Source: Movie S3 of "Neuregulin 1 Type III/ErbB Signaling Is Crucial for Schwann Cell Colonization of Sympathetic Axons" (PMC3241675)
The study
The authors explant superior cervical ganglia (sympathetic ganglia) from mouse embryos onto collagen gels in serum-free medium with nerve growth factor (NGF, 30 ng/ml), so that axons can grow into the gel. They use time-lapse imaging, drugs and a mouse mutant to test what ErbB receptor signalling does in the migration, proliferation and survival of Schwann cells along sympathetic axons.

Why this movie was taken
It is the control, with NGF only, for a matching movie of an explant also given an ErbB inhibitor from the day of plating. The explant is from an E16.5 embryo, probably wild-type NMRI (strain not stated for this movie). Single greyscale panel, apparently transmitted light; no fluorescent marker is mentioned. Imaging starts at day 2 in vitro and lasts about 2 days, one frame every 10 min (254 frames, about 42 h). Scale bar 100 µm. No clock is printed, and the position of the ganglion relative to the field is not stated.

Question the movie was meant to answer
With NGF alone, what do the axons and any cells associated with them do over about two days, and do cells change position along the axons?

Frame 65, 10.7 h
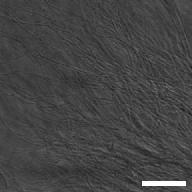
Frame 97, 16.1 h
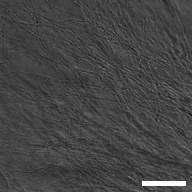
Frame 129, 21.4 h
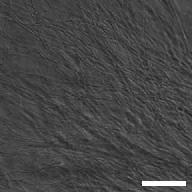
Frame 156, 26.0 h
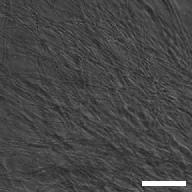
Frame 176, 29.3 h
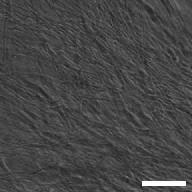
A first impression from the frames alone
Strong outward bias of moving bodies along axons in uniformly supplied NGF. Frames: moving bodies travel away from the dense side far more often than toward it. The notes count about 70 sustained outward stretches against about 12 inward, and these are not counted cells. Established: axons are tracks for Schwann cells, and axonal neuregulin acts on glial ErbB2/ErbB3. Inference: a bundle gives a two-way track, and NGF was in the medium rather than placed as a distal source. The bias therefore needs another cause, such as crowding near the ganglion with contact repulsion, a readout of axon polarity, or a ligand gradient along axons. The bias continues after the distal field fills in, so simple spreading into empty space may not explain all of it. Late growth cones could inflate the outward count.

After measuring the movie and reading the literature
Schwann cells mostly travel outward along sympathetic axons
In one movie of axons growing from a mouse sympathetic ganglion, 147 of 161 tracked stretches of movement along the axons led outward, and labelled Schwann cells in three other movies did likewise, as the paper already describes without counting; what sets the direction was not tested.

The cause of the direction was not tested: these movies contain no cut axons, facing ganglia or isolated glia, and the bodies in S3 carry no label. What can be settled is whether movement leans outward.

It does. Of 161 S3 tracks with a net move along the axons after frame 52, 147 led outward and 14 inward, from 568 tracks in all. The tracker recovered 60 outward and 60 inward synthetic bodies as 55 and 57. Image drift is about 0.3 µm/h against 13-15 µm/h for the tracks. Labelled cells in three other explants lean the same way: S1 70/6, S6 59/7, S10 33/6. The first reader's two refuting conditions, loss with labelled glia and a match to drift, are therefore not met.

The size of the lean is less certain. Counting runs rather than net tracks lowers it to 146/19 or 198/39 in S3 and to 103/48 in S6, and motion energy exceeds the inward value by at most 37 per cent. The inhibitor explant S4 is not a clean negative: 2/11 inward early, then 15/2 outward where the paper describes bare axons. Some S3 tracks may therefore be axon tips. S2 could not be tracked reliably.

The first reader argued that simple spreading may not explain the bias because it continues after the field fills. It does continue, but weakens, from 64/3 in f190-225 to 36/7 in f225-253, and the second halves of S6 and S10 are weaker too. Unbiased walkers from a one-sided source can give late ratios up to about 6.5, overlapping these values. Against local crowding alone, movement stayed outward, 37/5, where more moving neighbours lay ahead; still cells and the area outside the frame are missed. Bias under aphidicolin (S10) makes pressure from new divisions an unlikely sole cause, though Figure 3D shows mitosis reduced, not abolished. The paper finds no difference in migration distance with ErbB and apoptosis both blocked, against a necessary ErbB cue. I cannot tell whether another cause is needed.

The paper states the direction: 'a wave of migrating cells from the ganglion towards the periphery', with arrows in S6, S8 and S10. Figures 1-3 were opened and plot distances, not direction; Figures 4 and 5 were read by legend only. PMC3445819 reports the same migration in the same assay, and contact repulsion is a published drive for Schwann cells in nerve repair. New here are only the counts and the inward minority.

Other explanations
1) Growth cones counted in S3: not excluded. S4, described in the paper as bare axons, still gave 15/2 outward in f100-253; these may be axon tips or surviving cells. S4 had 30 axial tracks in all against 161 in S3, so a minority share is likely. Labelled cells show glia share the bias, but in other explants. As the main cause: 0.08. 2) Gel or stage drift: about 0.3 against 13 µm/h; <0.02. 3) Tracker bias: 55/57 on synthetic bodies; <0.02 for direction, but the ratio's size depends on the criterion. 4) Spreading from a one-sided source with persistence: part of the best account; supported by the late weakening, not separated from repulsion. 5) Pressure from new divisions: S10 keeps 33/6 with aphidicolin; the paper's Figure 3D shows mitosis reduced to about a fifth, not abolished, and the bias is weaker in its second half; unlikely as sole cause. 6) Axon polarity or NRG1 gradient: untested; the paper finds no difference in migration distance from control with ErbB and apoptosis both blocked, which argues against a necessary ErbB cue.

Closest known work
Nearest opened: PMC3241675 (source): same outward migration, stated and arrowed; it does not count direction. PMC3445819 (2012, same first author and assay, opened at passages): migration 'from the SCG explant to the periphery', leading-cell distances; no direction counts in the passages read. PMC11052573 (opened at passages): Slit-mediated contact inhibition of locomotion drives outward collective Schwann cell migration; differs in wound and nerve-bridge setting. PMC3957165 (opened at passages): zebrafish Schwann cells migrate along lateral line axons and need ErbB; it cites Perlin 2011, 'Neuronal Neuregulin 1 type III directs Schwann cell migration' (PMC3190382), which could not be opened, nor could the companion PMC3544780. PMC6914761 seen in search only. Left as new: only the direction counts and the inward minority in these movies.

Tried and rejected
Kymographs were dominated by static texture, with edge orientation spoiled by compression and the scale bar. Step-state reversals (out-to-in 13 of 121, in-to-out 12 of 18) suggested a local cue, but jitter on outward cells would give the same; zigzag runs replaced them and had too few reversals. GFP calibration in a check misread the bar in S1 and S6; redone in a check. A check printed nothing. Withdrawn on rechecking: 'plain wandering is a poor fit', 'no consistent bias in S4' as proof against growth cones, and 'about ten times' as a general ratio. S5, S7, S8, S9, S11 and S12 were not opened (limit of 5), so labelled cells under ErbB inhibitor (S8) are unchecked.

